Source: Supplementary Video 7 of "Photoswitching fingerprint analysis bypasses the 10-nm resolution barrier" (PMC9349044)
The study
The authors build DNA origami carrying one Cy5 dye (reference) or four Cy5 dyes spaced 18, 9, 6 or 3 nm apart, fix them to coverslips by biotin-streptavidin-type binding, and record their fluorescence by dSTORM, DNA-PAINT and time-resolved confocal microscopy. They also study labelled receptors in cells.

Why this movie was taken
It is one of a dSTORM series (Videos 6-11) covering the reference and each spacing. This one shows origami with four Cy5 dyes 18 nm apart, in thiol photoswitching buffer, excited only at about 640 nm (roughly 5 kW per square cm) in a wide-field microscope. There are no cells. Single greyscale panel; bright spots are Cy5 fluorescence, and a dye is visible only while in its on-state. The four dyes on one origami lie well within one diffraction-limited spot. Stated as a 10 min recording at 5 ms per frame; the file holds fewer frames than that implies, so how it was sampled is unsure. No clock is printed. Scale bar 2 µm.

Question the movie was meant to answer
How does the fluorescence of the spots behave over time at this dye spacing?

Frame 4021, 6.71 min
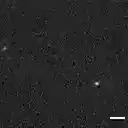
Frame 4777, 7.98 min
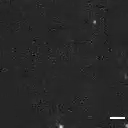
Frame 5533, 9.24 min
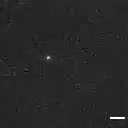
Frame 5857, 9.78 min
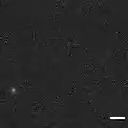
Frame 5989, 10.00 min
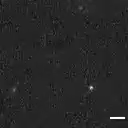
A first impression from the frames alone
An emitter becomes persistent only in the last half-minute, after nine minutes of ordinary blinking. Seen: a rather dim spot is lit at 9.43, barely at 9.71, clearly at 9.78 and weakly at 10.00 min in nearly the same place. The notes record it in almost every one-second sample over the last 13 s, with large brightness changes. Almost all other sites are dark a second after lighting. Earlier emission nearby, for example at 6.57 min, appears displaced by about 0.2-0.4 µm. The late onset is as unusual as the persistence. Inference: (a) one Cy5 entered a state that resists thiol trapping, with short dark states that lower its time-averaged brightness; (b) a photoproduct formed; (c) a fluorescent contaminant or loose labelled strand landed; (d) two close origami alternate. Four independent, mostly dark dyes taking turns would rarely fill nearly every sample. Certain: the persistence. Uncertain: cause and identity.

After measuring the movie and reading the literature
One spot stays lit late in recording
Near the end of a ten-minute recording, one place that had been dark in every earlier sampled frame began to glow and stayed lit to the end, and a few such lasting glows turn up in every comparison movie, nearly always where a dye also flashes normally, so this is probably a dye caught in a rare lasting state, although a stray fluorescent particle is not excluded.

The cause cannot be tested here: only a tenth of a heavily compressed file was available, without the raw 5 ms data, spectrum or lifetime.

In thiol buffer Cy5 is dark for seconds and lit for milliseconds, so four well-separated dyes should be caught in few samples. In this movie a lit site is lit again in the next sample in 38 of 485 cases. One site breaks the rule. It is dark in 560 samples, flashes from about frame 5611, and is lit in 23 of 23 samples from 5771 to the end. It is the densest run in the movie. Its width and position scatter are ordinary, its brightness about half that of ordinary bursts. Compression, drift, focus and neighbours do not explain it. The observation stands, except that the earlier light nearby comes from other sites, and this site did not blink before.

Is it an odd dye or a stray particle? A search for runs of at least 5 lit samples in 6 found 4 sites in this movie, of about 179, where shuffled frames give 0 or 1. In the four other movies, runs starting after frame 300 number 1 (reference), 3 (9 nm), 12 (6 nm) and 1 (3 nm). Leaving out the site in question, 19 of 20 also show ordinary bursts at the same place, 16 of 20 before the run. The 6 nm and 3 nm cases may be the paper's energy-transfer flicker, but the 7 other sites at reference, 9 nm and 18 nm spacing all flash too. Sustained runs are therefore usually made by the labelled dyes, which favours a Cy5 in a rare sustained on-regime (about 55%).

Against that, this site has no earlier burst. The fitted spread of site activity makes such silence 17% likely, so a late-landing stray emitter remains possible (about 30%). The reference run was bright and this one dim, so they need not be one state. A photoproduct is untested.

The paper shows pooled histograms and three example traces per spacing for the reference and 18 nm, with isolated bursts only. Its sustained or dim stretches are from 3 nm origami. Impurities that mimic dyes are documented. What is left as new is a small count of sustained runs, about 8 in 571 sites, where energy transfer is not expected. One late site is an ordinary outlier, useful mainly as a caution that a single emitter can add many localizations.

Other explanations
(1) Stray emitter: a contaminant, loose strand or origami that landed late. About 30%. For: 0 prior emission in 560 samples; lower brightness. Against: 19 of 20 similar runs are at flashing sites; scattered flashes over about 17 s instead of a step; sample washed, though re-binding is possible.
(2) Cy5 photoproduct. About 7%. Untested; with 641 nm excitation and a 679/41 filter a truncated blue product would be poorly detected (inference).
(3) Energy-transfer flicker on a misfolded or clumped origami. About 5%. For: 12 late runs at 6 nm. Against: the paper reports none at 18 nm, and its antibunching ratios at 18 nm overlap the reference.
(4) Two close origami, or four ordinary dyes taking turns. About 2%. Against: 23 of 23 samples lit, and position scatter no wider than ordinary. Frames 5861 and 5881, displaced 0.7 px in y, coincide with fitted light of 47 and 42 at the neighbour at y 91.7, so the neighbour adds light in at least 2 samples.
(5) Codec carry-over. Under 1%. Sheet frames lie at 12k+1, suggesting keyframes every 12 (inference); ordinary persistence is 5 of 72 within and 33 of 413 between groups.
(6) Drift or focus: neighbours keep their place and the width is normal.

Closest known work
Nearest opened: PMC9349044, the source. Same: sustained or renewed emission from one origami, dim stretches included (Fig. 2j, Extended Data 5). Differs: those are 3 nm origami, mostly within 30-60 s; here 18 nm, first lit after nine minutes. Left as new: a small count of sustained runs at 18 nm, 9 nm and single-dye spacing.
PMC6210800 (opened, passages): fluorescent impurities on coverslips resemble target molecules at kW/cm2. Same: the stray-emitter rival. Differs: 532 nm optics; late onset not described in the passages read.
PMC13197066 (opened, passages): Cy5 photophysical model; no match to persistent, outlier, dim or contaminant terms.
PMC9884076 (opened, passages): carbocyanine on-times against thiolate; no separate long-lived class in the passages read.
PMC9916991 (abstract only): red-shifted emissive Cy5 isomer.
PMC4180537 (far-red dye impurity, cited title): not available.

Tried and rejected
My first draft led with a stray emitter, using a 2.5% chance of silence from the median hit rate. The fitted spread of hit rates gives 17%, and 19 of 20 comparable runs sit at flashing sites, so that lead was dropped.
Rejected by measurement: codec carry-over, drift, defocus, bleed-through as the source of the run, and a link to 18 nm spacing. An onset ramp is not claimed: 20, 25, 35, 60, 116, then 34.
Weak detections dropped: in the running-median search, frame shuffling gave peaks up to 17.9 in this movie, so sites below that are not used. That filter reflects at the ends and inflates runs there; a check avoids it. In a check this site is listed at (13,91) merged with its neighbour, so the '10 bursts' listed there belong to the neighbour.
Not opened: the second 3 nm movie and the DNA-PAINT movies.

